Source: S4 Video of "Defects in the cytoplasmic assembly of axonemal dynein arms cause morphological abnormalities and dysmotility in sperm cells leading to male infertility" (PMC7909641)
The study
The authors examine men carrying mutations in genes for factors that help preassemble axonemal dynein arms (the motors of cilia and flagella) in the cytoplasm. They compare the men's respiratory cilia and sperm flagella by high-speed video microscopy, immunofluorescence and electron microscopy.

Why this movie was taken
It is part of the high-speed video set of respiratory cells, which includes a healthy control and several patients. This one shows a ciliated respiratory cell from individual OP-3141, an adult man with a hemizygous deletion of the X-linked gene DNAAF6 (PIH1D3). Respiratory cells were collected by nasal brush biopsy. Single panel, greyscale transmitted light, no fluorescent marker reported. According to the methods, cilia were filmed at 25°C on an inverted microscope with a 40x or 63x objective; which one was used here is not stated. The file has 136 frames of 720 by 480 pixels. Frame interval, playback speed and scale are not given, and no clock or scale bar is visible in the first and last frames.

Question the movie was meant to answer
What, if any, movement do the cilia of this individual's respiratory cells show?

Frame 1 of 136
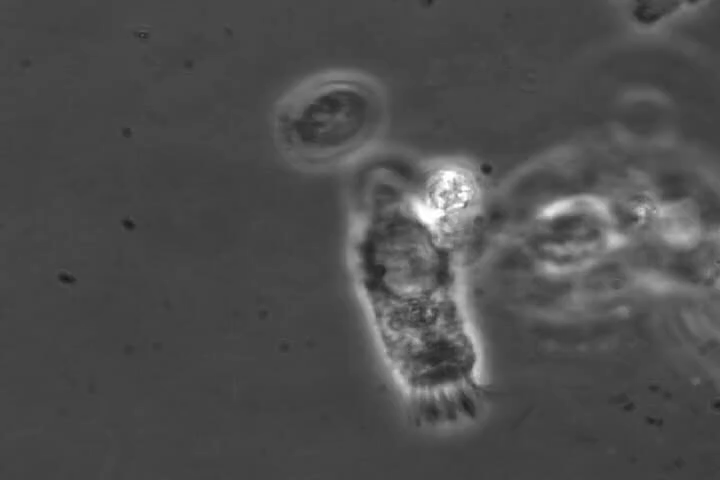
A single multiciliated airway cell, freed from its epithelium by the nasal brush, still has its columnar polarity: a tapering basal end, a large oval nucleus, granular cytoplasm that is probably rich in mitochondria, and a dense apical zone where the basal bodies should lie. From that apex a short brush of cilia projects into open medium. A refractile rounded body, probably a damaged cell or bleb, clings near the base, and other shed cells lie nearby.

In healthy airway cells, outer and inner dynein arms slide neighbouring axonemal doublets against each other. Structural restraints and regulation turn that sliding into coordinated beating, normally many cycles per second, which moves mucus. DNAAF6 acts earlier, in the cytoplasm, helping chaperones fold and preassemble the dynein arms before they enter the cilium. This man's only copy of the gene is deleted, so the movie asks whether his cilia have enough motor left to move.

The cell has clearly built and docked its cilia, as expected if the defect spares ciliogenesis. They stand fairly straight, in slightly splayed tufts. One frame cannot separate immotile cilia from beating ones caught mid-stroke, and the dynein arms themselves are far below the resolution here.

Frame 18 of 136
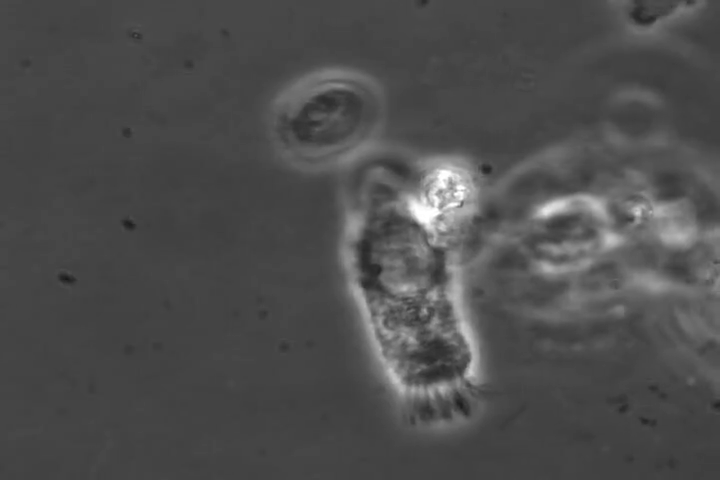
The cilia show no beat over this interval. The same splayed tufts keep their spacing, tilt and nearly straight shape each time, with no bend travelling from base to tip and no alternation between power and recovery strokes. A cilium beating with appreciable amplitude should appear in different poses, so the first-frame possibility of a brush caught mid-stroke becomes less likely. Very small twitches, or a beat that happened to match the sampling, are not excluded.

The cell does shift slightly sideways, but the neighbouring shed cells and debris shift with it by a similar amount. This is passive drift of the fluid or stage, rather than propulsion by the cilia. Its nucleus and granular cytoplasm keep their arrangement.

Stillness fits axonemes with too few dynein arms to drive doublet sliding, as expected if loss of DNAAF6 blocks preassembly. Cell damage or energy depletion after brushing could also stop cilia, and the movie alone cannot separate these.

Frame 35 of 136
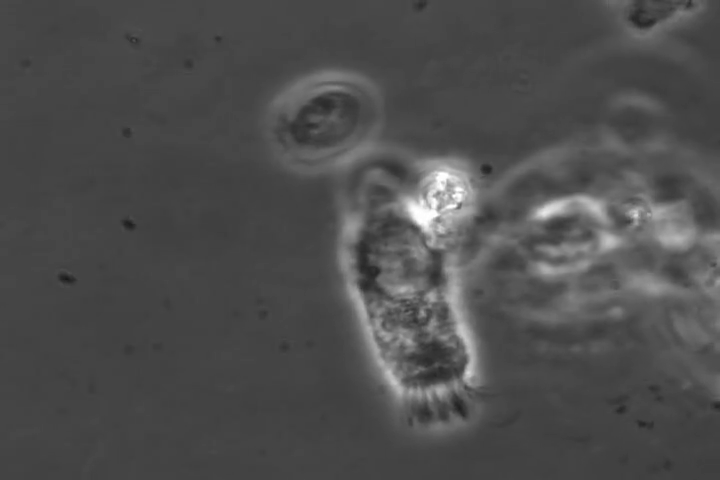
The cilia remain motionless. At closely and unevenly spaced moments, each tuft keeps the same angle and the same gaps to its neighbours, and the slanted cilia at one corner of the apex hold their pose too. This makes a beat that happened to match the sampling less likely, though twitches too small to resolve remain possible.

The surrounding fluid gives a second, independent test. Beating cilia drag the medium along and would sweep or swirl nearby particles, but the small specks beyond the ciliary tips shift only slightly, with no stream or vortex centred on the apex. The cell and its shed neighbours again creep together by a small amount, as in passive drift.

The cell body keeps its outline, nucleus and granular cytoplasm, with no new swelling or blebbing. That argues against cell breakdown during this interval, but does not show that ATP is adequate. A lack of dynein arms therefore remains the probable, untested explanation.

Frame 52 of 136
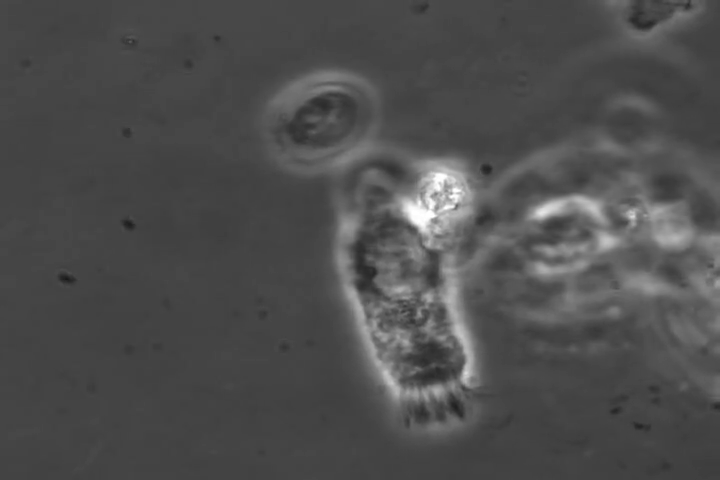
The cilia still produce no visible beat. Through this interval the tufts keep the same straight, splayed pose relative to the apex, and the slanted cilia at its corner neither bend nor recover. The whole cell creeps slightly sideways, and the nearest shed cells go with it by nearly the same amount. Loose debris moves the same general way, but some pieces go farther than the cell and others lag well behind. The pieces are therefore drifting loosely rather than as one block, with no sign that the cilia are pushing fluid.

One refinement to the flow argument: several dark specks stay fixed while everything else drifts, and the same pattern of specks appears in the study's healthy control movie, so they lie on the optics and cannot report flow. Only the drifting particles count. Their unequal steps suggest that at least some are free of the glass, and none of them streams toward or away from the ciliary tips.

The nucleus and granular cytoplasm remain unchanged. Persistent stillness fits axonemes lacking enough dynein arms to bend, but still does not separate that from energy depletion.

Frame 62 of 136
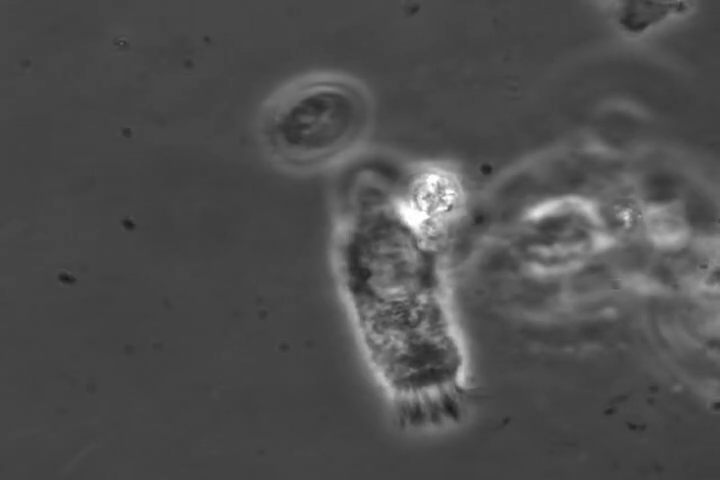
The cilia remain immotile while the cell makes its fastest drift so far, covering in ten frames more than half the distance of the previous fifty. Each tuft keeps its nearly straight shape, its tilt and its spacing, and the slanted cilia at the apical corner show no bend or recovery. The shed neighbours and the debris near the ciliary tips go the same way by similar distances, and loose specks at the basal side of the cell go farther still. No pattern centres on the cilia, so this is still passive drift.

The straight pose says little about the cause. In demembranated sea urchin sperm, abrupt ATP removal can lock dynein onto the doublets and freeze flagella in bent "rigor" waves, and no such curves are visible here. But cryo-electron tomography found dyneins tightly bound in straight as well as curved regions of ATP-free sperm axonemes (PMC6249098). Straight cilia are therefore compatible either with too few dynein arms or with lost ATP, and the movie cannot show the arms themselves.

The nucleus and granular cytoplasm are unchanged.

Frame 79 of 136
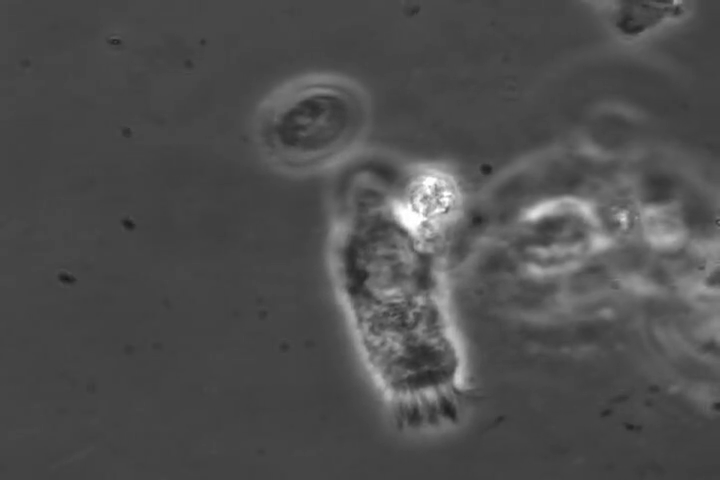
The cilia remain immotile, and the surrounding fluid now gives a somewhat better test of that. The tufts keep their straight pose and spacing, and the slanted cilia at the apical corner neither bend nor recover.

Some small particles move two to three times as far as the ciliated cell, while its out-of-focus shed neighbour moves slightly less than it does. Probably a weak current carries suspended particles past cells that are heavier or partly held by the glass. At least some particles are therefore free enough to report flow. A speck beyond the basal end of the cell, far from the cilia, moves about as far, and in broadly the same direction, as a rod near their tips, so the cilia add no visible current of their own.

The nucleus and granular cytoplasm are unchanged. The absence of pumping fits axonemes without enough dynein arms, but would look the same in cilia short of ATP.

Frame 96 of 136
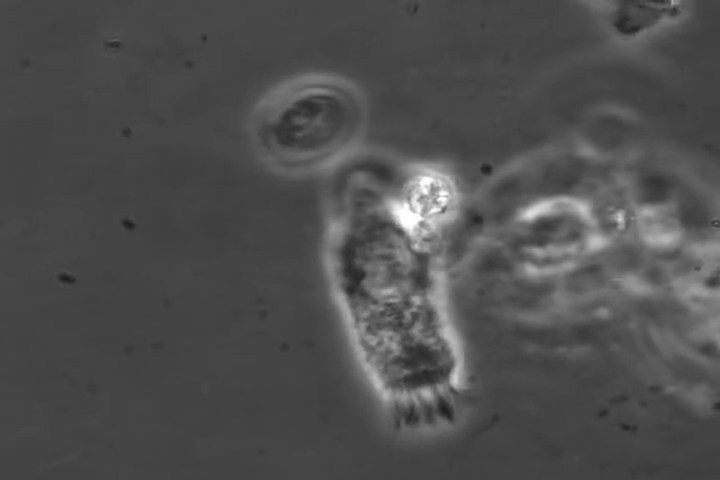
The cilia stay immotile, and the cell body shows no reaction to any ciliary thrust. Each tuft keeps its straight shape and spacing, and the slanted cilia at the apical corner hold their tilt, while base, nucleus and apex all creep sideways by about the same small distance. The cell therefore translates without visibly turning or rocking.

That matters because a beating cilium pushes back on the cell that carries it. In other brush samples, loose cells with active cilia often jiggle, spin or swim. This cell is probably only weakly held, since nearby particles and shed cells creep the same way by slightly different amounts, but partial attachment to the glass could still hide a feeble thrust.

The lack of recoil adds to the lack of bending and pumping. It agrees with axonemes that generate little or no force, as expected if dynein arms fail to preassemble without DNAAF6, though ATP shortage would look alike.

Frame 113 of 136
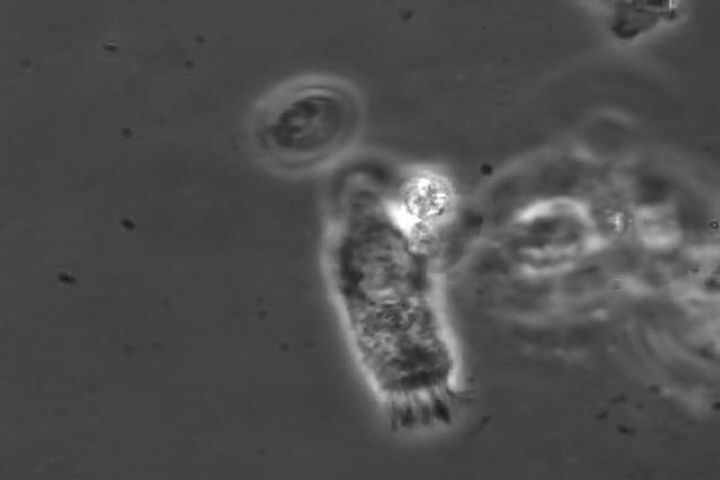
The cilia show no beat here, and no part of the brush behaves differently from the rest. Every tuft I can resolve keeps its tilt and spacing, including the slanted cilia at the apical corner, while the cell creeps slightly sideways. A dark rod just beyond the tips swings by about 12 degrees and moves about twice as far as the cell, ending a little nearer the brush. Free specks far from the cilia also outrun the cell, so weak background flow probably explains most of this without pumping.

The uniform stillness is informative but does not say which arms are missing. Cilia with inner arm and ruler defects typically beat stiffly and fast (PMC11274998), which this cell does not do. Most other men with DNAAF6 mutations had static cilia with loss of both arm types, though one kept patches of disorganised beating (PMC5309803). Complete immotility also occurred in a DNAH5 patient who lacked outer arms but kept normal staining for an inner arm protein (PMC13256310). A severe shortage of both arms is therefore likely here from his gene, not proven by the stillness. One cell may not represent his epithelium, and ATP shortage could also stop every cilium together. The nucleus and granular cytoplasm are unchanged.

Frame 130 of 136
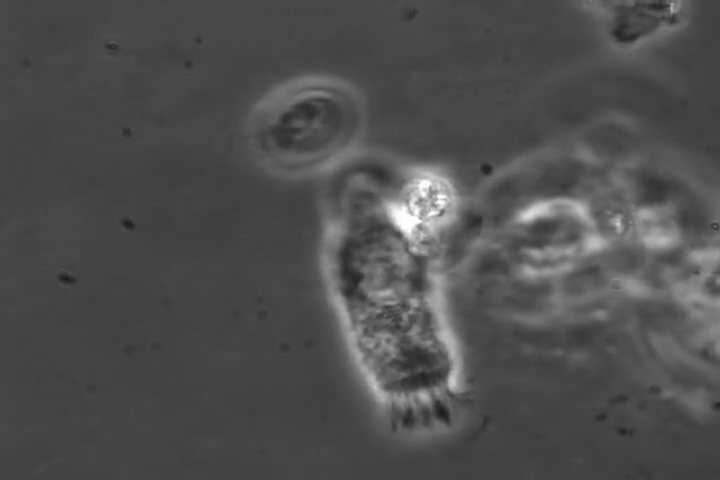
The cilia stay immotile almost to the end of the movie. Each tuft and the slanted cilia at the apical corner keep their pose, and because the cell has now almost stopped drifting, slow translation can no longer mask a small bend.

The dark rod just beyond the tips becomes more evenly dark and more curved, at about the same length, but barely leaves its place. It is probably loose debris turning or tilting through focus, by thermal motion or weak flow. Distant specks have nearly stopped as well, so the rod rests when the background current rests. A free particle this close to working cilia would normally be swept away, so its staying there is the most local evidence yet that they pump no fluid.

For this cell, the answer is no visible ciliary movement. If his whole airway behaves this way, mucus would have to be cleared mainly by coughing. The likely cause remains failed dynein preassembly without DNAAF6. Showing that the arms are missing needs immunofluorescence or electron microscopy, and ATP shortage remains untested here.

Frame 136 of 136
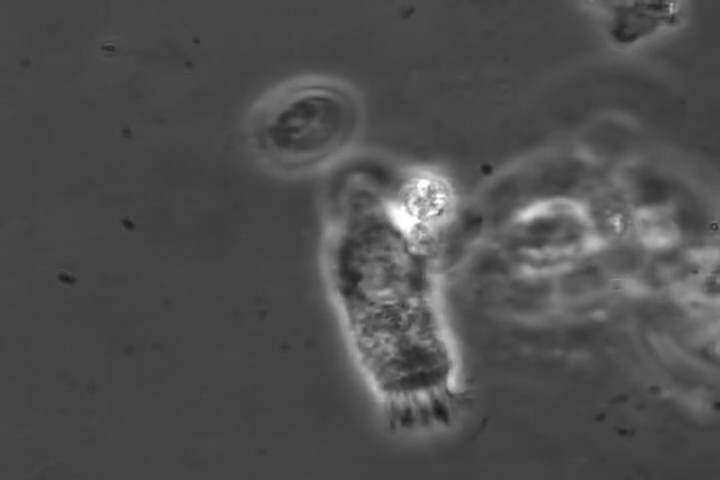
The cilia end the movie as they began, with no visible beat. Through consecutive frames each tuft and the slanted cilia at the apical corner keep the same straight pose, tilt and spacing. To look this still while beating, every cilium would have to return to the same position in every frame, which is very unlikely. Only twitches below the resolution remain possible.

The cell creeps sideways very slightly. Free specks far from it shift a little more and the rod beyond the tips stays close by, so weak background flow accounts for the motion. The nucleus and granular cytoplasm are unchanged.

This cell therefore built a ciliary brush that produces no detectable bending or pumping. Assembly of the cilium and assembly of its motors are separable, so loss of DNAAF6 probably left axonemes short of dynein arms. The movie cannot show whether his sperm flagella, which build their own dynein set, share the defect.

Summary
A multiciliated airway cell clears mucus when dynein arms slide axonemal doublets and restraints convert that sliding into bending. DNAAF6 helps preassemble those arms in the cytoplasm, and this man lacks the gene. His cell nevertheless built an apical ciliary brush, visible from frame 1, consistent with ciliogenesis not requiring the motors.

With no clock or frame interval, times are frame numbers only. From frame 1 to 136 the tufts kept essentially the same straight pose, tilt and spacing, with no bend or recovery. Once drift is discounted, the brush is as stable as the cell body. The cell crept unevenly sideways by about a tenth of its own length, fastest around frames 52 to 62, and had almost stopped by about frame 106. Shed cells and free particles crept the same way by differing amounts, some particles farther than the cell, so a weak background flow probably carried them. No stream centred on the cilia and no recoil of the cell appeared. The nucleus and cytoplasm kept their arrangement, apart from slow changes of texture that could be focus. Too few dynein arms is the likely cause, but the movie shows neither the arms nor the cell's ATP supply.

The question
The cilia of this cell show no visible beat: they appear immotile. The movie answers this clearly for the one cell but only partly for the individual, because other cells could differ; one other man with a DNAAF6 mutation had static and beating patches in the same sample (PMC5309803). Frames 1, 35 and 79 show the same ciliary pose despite drift. Frames 113 to 136 are strongest, because drift has nearly stopped and the consecutive frames at the end look alike. In the study's healthy control movie, by contrast, cilia change pose from one frame to the next, so beating can be seen in this kind of recording. The debris rod beyond the tips drifted slowly nearer the brush earlier on, as the background flow ran, then stayed there in frames 113 to 136, so no pumping is evident. Twitches below the resolution remain possible. The movie does not establish missing dynein arms as the cause, and it does not address the sperm.

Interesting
1. The cilia stand in splayed tufts, and some slant outward at one apical corner. Adherent mucus could bundle them, or basal bodies may lack the alignment that, in other ciliated epithelia, flow and beating help refine. The tufts are clear, but the cause is a guess: brushing could also do this, and beating cilia in the healthy control also look clumped. Washing off mucus and measuring basal foot orientation by electron microscopy, against control cells, would test it.

2. Small dark rods lie near the cell. The one beyond the tips turns, bends and changes contrast, and is about as long as this cell's cilia, so it could be a shed cilium; a bacterium, which often colonises airways that clear poorly, or debris is also possible. Confidence is low. Gram staining, culture and acetylated tubulin staining would separate these.

3. The refractile body at the cell's base, possibly a neutrophil or a damaged cell, slowly changes its internal bright pattern across the movie. The pattern persists between neighbouring frames, so rapid Brownian dancing of its granules is not seen. Slow turning, a slow change of focus or gradual internal rearrangement could each explain it. Confidence is low. A focus series, a viability dye and neutrophil elastase staining would test this.

